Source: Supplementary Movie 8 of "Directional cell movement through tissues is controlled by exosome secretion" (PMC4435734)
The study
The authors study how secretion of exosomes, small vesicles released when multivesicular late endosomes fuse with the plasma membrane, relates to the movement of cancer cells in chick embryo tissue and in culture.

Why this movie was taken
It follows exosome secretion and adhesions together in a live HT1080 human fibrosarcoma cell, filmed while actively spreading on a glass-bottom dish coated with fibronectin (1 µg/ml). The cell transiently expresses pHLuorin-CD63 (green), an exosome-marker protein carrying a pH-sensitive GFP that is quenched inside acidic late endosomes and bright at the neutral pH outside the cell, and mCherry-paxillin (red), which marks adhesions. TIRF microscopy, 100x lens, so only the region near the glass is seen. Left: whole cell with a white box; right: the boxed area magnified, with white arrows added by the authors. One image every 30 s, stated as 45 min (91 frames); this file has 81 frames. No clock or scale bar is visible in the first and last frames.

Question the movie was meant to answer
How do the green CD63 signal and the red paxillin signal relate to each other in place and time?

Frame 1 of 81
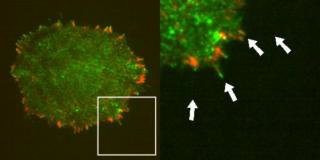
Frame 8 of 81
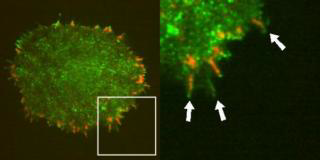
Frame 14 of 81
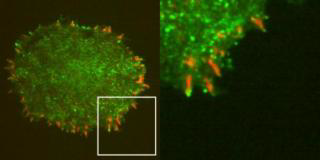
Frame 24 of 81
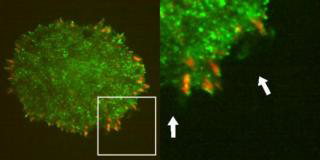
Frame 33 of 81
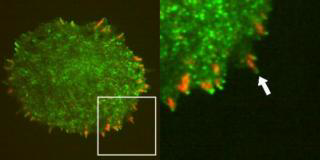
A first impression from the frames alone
Neutral-exposed CD63 repeatedly reaches bare fibronectin before paxillin, then caps the outer tip of the adhesion. Seen: new contacts first show CD63 (frames 3-5, 26, 28, 44, 71, 76). Paxillin then fills the shaft behind a CD63 tip (frames 7-10, 28-30, 30-33, 49, 73-74, 78-81). The earlier notes put the usual lead at about 0.5-2 min. Inference: exosomes may be deposited before adhesion assembly and help it. The alternative is that CD63 already in the plasma membrane arrives with the protrusion, before paxillin is recruited.

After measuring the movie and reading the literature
Green-marked cell edge arrives before adhesion protein
In one spreading cancer cell, a surface-exposed exosome marker reached new contacts about a minute before the adhesion protein paxillin built up there, an order the source paper already reports; the movie cannot tell whether the marker is released vesicles or simply the cell membrane arriving first.

The deciding test, a neutral membrane marker beside CD63 when adhesions start, cannot be run on this movie. One test that I could run came out partly against my preferred reading, as given below. Everything here concerns one HT1080 cell, apart from weak support from one cell in Movie 6.

Thin green filaments and arcs reach past the margin as the cell spreads, and paxillin then fills some of them from behind. At ten contacts, each colour scaled to its own maximum, CD63 reached half-maximum before paxillin in nine and together with it in one; the median lag was one minute. Background noise is equal in both channels. Among 16 adhesion clusters found without the arrows the median is similar, but three run the other way. The rest of the cell margin and Movie 6 agree more weakly.

The tip cap is half right. Green extends beyond red in nine of nine profiles, but a true tip maximum is clear at three, and the average edge has none. Mostly, paxillin starts slightly behind the edge.

Are exosomes laid down first? I followed green arrivals at least four pixels outside the recent outline. Of 58 sites, 34 returned to background within three minutes and two of those gained paxillin in that time; of 14 that stayed, six did. Sticky deposits should remain, as the trails in Movie 6 do. The arriving green is dim with nearly the interior colour ratio, and Supplementary Fig. 5 shows green over the whole control cell surface. These points favour marked membrane touching down, with paxillin following where the protrusion holds. Filopodial adhesions are known to mature in this way.

Against this, arrivals that stayed were greener at touchdown at all distances tested, and those that later gained paxillin were greener at four and six pixels, though not at two. Tighter contact or more released CD63 could each explain it. Tip puncta occur; surface CD63 disappears in Rab27a-depleted cells; and those cells assemble adhesions more slowly, although their adhesion number does not differ significantly. I put marked membrane at about 60% and local exosome release at about 35%.

The source paper already reports the order: CD63 first for 93% of adhesions, median two minutes, illustrated with two of these projections and plotted. What is left is a modest caution from one compressed movie: CD63 often arrives without an adhesion. A membrane marker at adhesion onset, in control and Rab27a-depleted cells, would separate the readings.

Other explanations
1. Exosomes released at the site precede and help build the adhesion (authors' view), about 35% as the main cause of the lead here. For: greener touchdowns more often persist and gain paxillin; tip puncta; surface CD63 lost in Rab27a knockdown; slower adhesion assembly in knockdown; CaaX-negative CD63 deposits behind cells. Against: 34 of 58 green arrivals leave nothing within 3 min; no fusion flash is resolvable at 30 s; the number of peripheral adhesions is not significantly different in knockdown, though assembly is slower. Both causes may act together.

2. Detection artefact from brighter green, about 3%. Against: equal noise, and the lead survives fraction-of-maximum thresholds.

3. Fixed channel misregistration making the cap, about 2%. Against: green lies outside red on edges facing down, down-right and right.

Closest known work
Nearest: PMC4435734 (source, opened): same movie, order and lag range; reads green as exosome secretion. What is left beyond it: the fate count of green arrivals.
PMC7190671 (opened, passages): same group; restates fusion before adhesion by 1-2 min. CaaX control is for deposits behind cells; I found none at adhesion onset in the passages read.
PMC12803517 (opened, passages): HT1080, CD63 puncta at filopodium tips, filopodium shortly after MVE fusion; no paxillin order there that I saw.
PMC4167701 (opened, passages): filopodial integrin adhesions elongate and mature with lamellipodial advance, DiI membrane stain; same geometry, no CD63.
PMC6605799 (abstract only): exocytosis hotspots beside focal adhesions.
PMC5651867 (abstract only): myosin X gathers at nascent adhesions before filopodia.

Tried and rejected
- My earlier claim that touchdown CD63 does not predict adhesion (p=0.57) is withdrawn: event-level tests give p=0.006 at 4 px, 0.010 at 6 px, 0.93 at 2 px. The pixel-level p=0.0007 was pseudoreplicated.
- Transient residual test: circular selection, replaced by checks.
- Pixel count of 1,388 is no longer the headline because points are not independent and include edge jitter.
- Absolute 5 sd onsets at S1 and S3: spoilt by halo near the cell.
- Movie 7 arrivals, only 6 points: not used. First Movie 6 run crashed, rerun in a check.
- A general CD63 peak at the rim: not found.

